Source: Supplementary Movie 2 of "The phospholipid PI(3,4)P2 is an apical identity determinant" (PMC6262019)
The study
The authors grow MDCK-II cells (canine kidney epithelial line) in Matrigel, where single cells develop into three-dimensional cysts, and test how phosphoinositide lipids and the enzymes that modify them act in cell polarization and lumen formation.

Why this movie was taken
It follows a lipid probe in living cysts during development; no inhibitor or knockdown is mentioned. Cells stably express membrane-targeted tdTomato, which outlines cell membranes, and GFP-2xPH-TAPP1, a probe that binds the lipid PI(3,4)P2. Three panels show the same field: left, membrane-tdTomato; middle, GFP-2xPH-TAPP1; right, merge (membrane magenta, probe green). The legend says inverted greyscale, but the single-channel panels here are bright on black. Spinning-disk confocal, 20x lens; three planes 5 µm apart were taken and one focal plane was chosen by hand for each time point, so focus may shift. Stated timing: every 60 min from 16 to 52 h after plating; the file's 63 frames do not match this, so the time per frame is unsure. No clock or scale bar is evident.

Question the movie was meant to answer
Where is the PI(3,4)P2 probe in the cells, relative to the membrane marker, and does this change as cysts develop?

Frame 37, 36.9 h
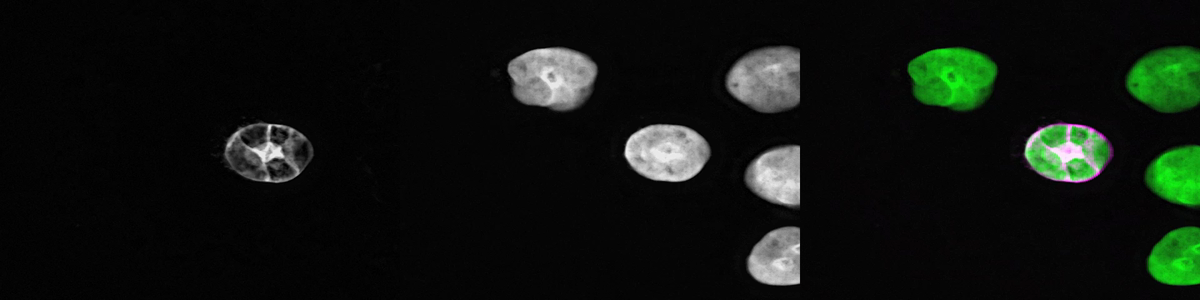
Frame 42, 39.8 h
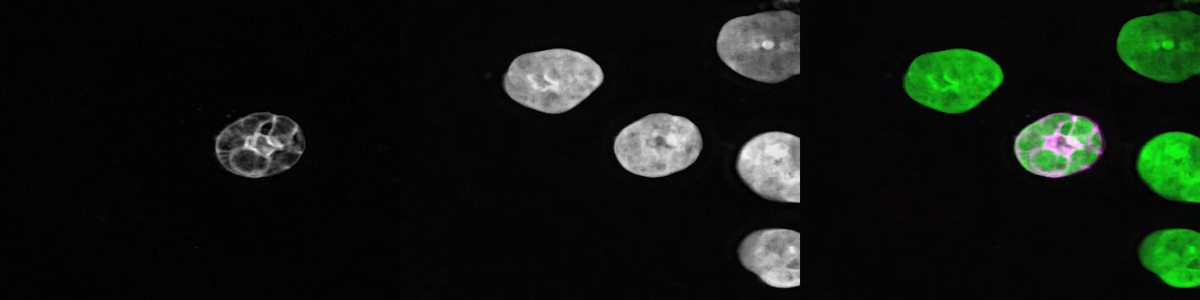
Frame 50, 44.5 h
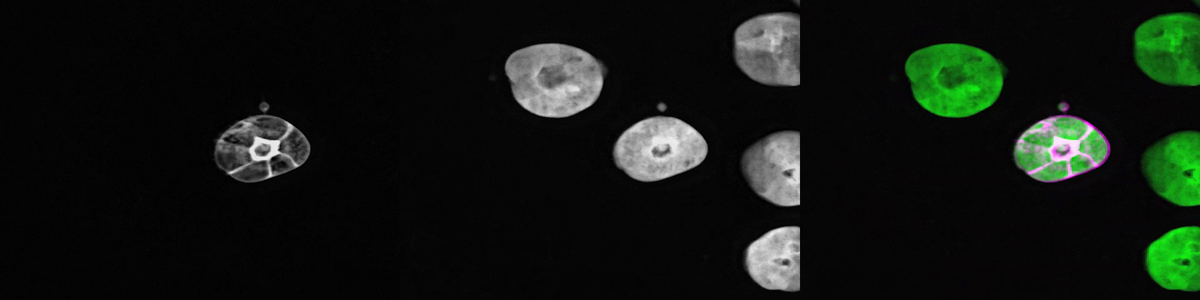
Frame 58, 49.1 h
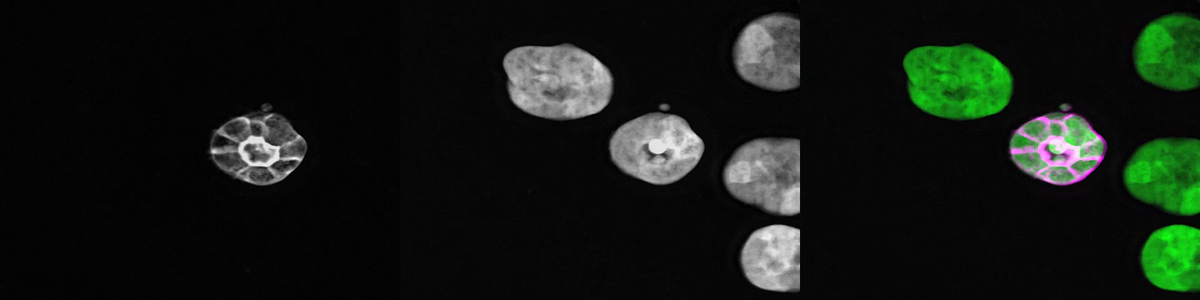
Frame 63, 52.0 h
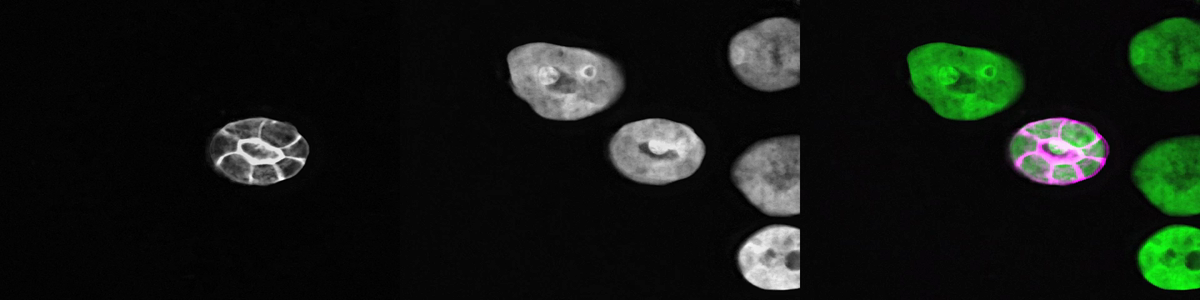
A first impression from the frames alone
A piece of cyst wall appears to fragment, with material appearing on both the lumen and matrix sides. Seen: one or two wall cells are probe-bright from 40.4 h. At 43.3 h the adjoining wall holds many small round membrane profiles, and a body with a thin tail appears just outside. A probe-bright lobe lies in the lumen by 43.9-44.5 h and a distinct body by 45.0 h. Established: MDCK epithelia commonly extrude dying cells. Inference: fragments leaving both apically and basally would be unusual and could reflect a cell breaking up while polarity is still maturing. No death marker is shown.

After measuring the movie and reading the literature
Kidney cyst sheds material inward, perhaps also outward
In one small kidney-cell cyst a bright body forms inside the cavity and a tiny membrane-bearing body appears just outside at nearly the same time, but nothing in the images shows that both came from one disintegrating cell, and two neighbouring cysts form inner bodies without an outer one.

In this movie a canine kidney cyst opens its lumen while a lipid probe and a membrane marker are followed. The first reader proposed that a bright wall cell broke up and sent pieces both inward and outward. The tests this needs, tracing each piece, counting cells and a death marker, cannot be run here: one plane of three was picked by hand per time point and the images were sharpened.

Both pieces are seen. The outer one is absent in frame 47, dim and tailed in 48, bright from 49, and then nearly stationary to 61. It carries membrane marker, which among cysts fully in view only the central one expresses strongly, so it was probably shed by this cyst. The inner one starts as a lobe in frame 49, rounds up over 51-54 and stays to the end. In the seven frames where the lumen could be segmented well, its probe signal is about twice that of empty lumen, with no clear membrane rim of its own.

The link is untested, and several measurements speak against using it. The bright wall sector dims as the lobe appears, but is bright again from frame 52. Compared with all sectors, that dimming ranks only 9th of 184 in the same cyst, and the upper-left cyst shows bigger falls at frames 45-49 with no body forming. Small round membrane profiles are visible in frame 48, yet their number is not above that of neighbouring frames; planted rings changed the count by only 0-7, so this test is too weak to exclude fragmentation. The two bodies differ in composition, and the outer one moved 12 pixels between its first two frames. Brightness itself is a poor sign of death, because sharp cell-to-cell differences are common in neighbouring cysts. In favour of a link are the one-frame coincidence and the specks in frame 48.

Inner bodies occur in three cysts, an outer body in one of the three, though the upper-right cyst is partly out of view. Supplementary Movie 1 cannot test it.

The opened text and figures 1-5 do not report it; Supplementary Fig. 2b was unavailable. Extrusion into the lumen, with a basal minority, is documented for MDCK cells, and a large-apical, small-basal split for Src-transformed zebrafish cells. What is left as new is one coincidence in one cyst. I favour ordinary shedding inward plus a separate small outer body (about 55%), and give a true two-way split of a normal cell about one in ten.

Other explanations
1. One cell broke up and released pieces both ways (first reader); about 20%. For: bodies appear one frame apart; both carry probe; specks in frame 48; the outer body carries tdT, strongly expressed only by the central cyst among cysts fully in view, so probably from this cyst. Against: 1 of 3 cysts only; composition differs (outer body tdT and GFP peaks similar, inner body GFP-rich without extra tdT), though size and halo could contribute; settled outer body is not over the bright right end; no excess profiles (weak test).
2. Inner body is an attached apical bulge of a living bright cell; about 20%. For: bright wall points at it in frames 59-62. Against: rounded and bordered by dark lumen in several frames, lasts over 10 frames. Not resolved in one plane.
3. Artefact (hand-picked planes, tangential cuts, unsharp mask); about 5% for everything, but a serious possibility for the round profiles and for the wedge's coming and going. Against for the bodies: each persists a dozen or more frames.
4. Outer body drifted from a short distance or was older debris; included in the best explanation. For: 12 px move between its first two frames; tdT specks around this cyst since frame 24. Against a distant source: tdT content, later near-stationary.
5. Wedge brightness signals death: weak, since sharp GFP differences between cells are common in the three right-hand cysts; a large round outlined cell at upper right in frame 41 allows a recent division.

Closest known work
Nearest: PMC6030118 (opened). MDCK cysts: most caspase-3-positive cells in control cysts lie inside, consistent with apical extrusion; basal extrusion also occurs (34% of extrusions in 2D control cultures, 73% with NLP). Same: cell line, cysts, both directions. Differs: whole cells going one way, with death marker and damage. 
PMC6224566 (opened): vSrc cells in zebrafish surface epithelium split into a larger apical and a smaller basal part, both released, caspase-3 negative, around mitosis. Same: proposed geometry. Differs: oncogene, zebrafish; passages read do not report the split in MDCK cysts.
PMC3527519 (opened): luminal cell accumulation in 28% of control-shRNA MDCK cysts after HGF; luminal cells are not rare. 
PMC6400930 and PMC7349681: abstracts only.
Left as new: only the near-coincident inner and outer bodies, n = 1 cyst, origin untraced.

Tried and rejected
Wedge dimming as evidence that a cell left: rejected as non-specific after a comparison over all sectors. Profile count to prove or exclude fragmentation: no outlier, and planted rings show it is insensitive. Earlier precursors of the outer body: none at that spot in frames 44-47, only small tdT specks since frame 24. Whole-cyst drift: rejected, motion differs. Repeated or spliced frames: none, adjacent differences 2.8-7.0. Saturation: single-channel peaks below 250 in frames 43, 48, 50. Movie 1 as a repeat: uninformative. The outer-body search in a check was contaminated by the cyst's right edge; a check replaced it. The lumen segmentation in a check worked in only about half the frames (ring not closed), so body values rest on 7 frames.

